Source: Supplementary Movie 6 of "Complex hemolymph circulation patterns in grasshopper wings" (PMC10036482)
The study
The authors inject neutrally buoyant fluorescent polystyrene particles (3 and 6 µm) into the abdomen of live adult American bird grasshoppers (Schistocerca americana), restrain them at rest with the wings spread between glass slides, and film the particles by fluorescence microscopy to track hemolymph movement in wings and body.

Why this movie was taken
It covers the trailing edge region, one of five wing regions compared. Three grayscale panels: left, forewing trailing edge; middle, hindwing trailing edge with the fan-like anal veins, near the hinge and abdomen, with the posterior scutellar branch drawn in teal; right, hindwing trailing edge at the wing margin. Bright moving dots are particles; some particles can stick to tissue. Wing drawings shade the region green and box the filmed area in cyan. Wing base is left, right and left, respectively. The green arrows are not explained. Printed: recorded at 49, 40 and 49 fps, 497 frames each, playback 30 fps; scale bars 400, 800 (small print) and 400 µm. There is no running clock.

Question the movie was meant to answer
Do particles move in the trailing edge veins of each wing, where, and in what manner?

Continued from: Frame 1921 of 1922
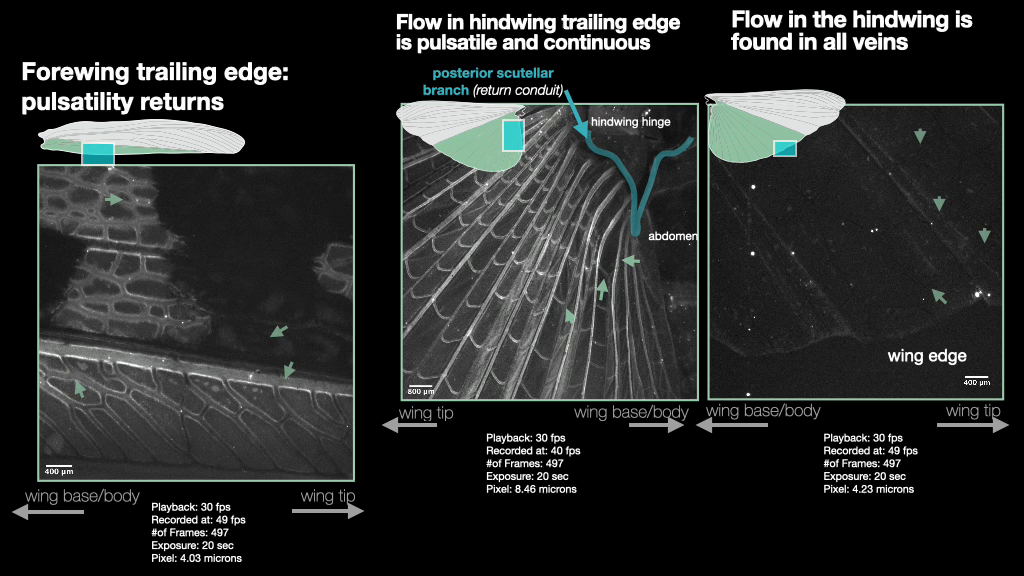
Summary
Grasshopper hemolymph circulates through tubular wing veins, and thoracic wing hearts draw it back out of adult insect wings by suction [PMC10113369]. The movie shows three separate recordings in turn, each held still outside its own stretch: forewing (frames 61-557), hindwing margin (from about 617, repeating from about 1213 and 1809) and anal fan (about 1277-1773). Stillness outside those stretches carries no biological meaning.

In the forewing's stout longitudinal vein, one particle entered at about frame 180 and drained 2.9 mm toward the body; a second followed from about frame 445. Both moved in surges of 1-1.9 mm/s about every 1.3-1.5 s, with near rest between. At the hindwing margin, particles moved steadily at 0.1-0.3 mm/s through cross veins, mostly toward the base. In the anal fan, one particle crossed to a neighbouring vein and surged toward the hinge every 1.7-2 s, reaching the side of the scutellar branch by about frame 1685.

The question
Particles do move in the trailing edge of both wings. In the forewing the main vein drains baseward in pulses of about 0.7 per second, shared by particles millimetres apart, with brief backward slips after some surges (frames 117-149 and 541-553). In the anal fan, movement toward the hinge pulses at about 0.5 per second, while some particles step away from the hinge and through cross veins (1277-1757). At the hindwing margin flow is continuous, slowing or pausing at a longitudinal vein (1025-1213). The green arrows lie beside veins that carry moving particles. The panel titles on pulsatility are supported; the fan's resting phases leave "continuous" better supported at the margin. Flow in all hindwing veins is not shown, because only a few veins carried traceable particles, and none was seen to enter the scutellar branch.

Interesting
Pulses are strong in the forewing's main vein and in the fan near the hinge but absent at the hindwing margin. Fine, branching and probably compliant veins may smooth the pump's pressure swings. Confidence is moderate, since the sites were filmed separately. Filming the margin and hinge together with the wing heart would test it.

The forewing and fan beat at different rates, both slower than the roughly 0.9 Hz compressions around the abdominal heart of this species [PMC2672055]. Separate wing hearts could set each wing's rhythm, but temperature, handling or breathing could also differ between recordings. Confidence is low; simultaneous filming of both wings, both wing hearts and abdominal ventilation would separate these.

Some particles moved against the main drainage, in the dark forewing area, the mesh and the outer fan. Cross veins may form small loops that hold blood longer and supply tissue between the main channels. The directions are seen; the function is a guess. Mapping dense tracks and dye residence time, before and after blocking a cross vein, would test it.

The edge cluster and large margin dots never moved during real playback. Some may lie on the glass, as one lies outside the wing; others may be caught where veins meet the margin, or bound by hemocytes. Staining hemocytes and refocusing through the wing would distinguish these.

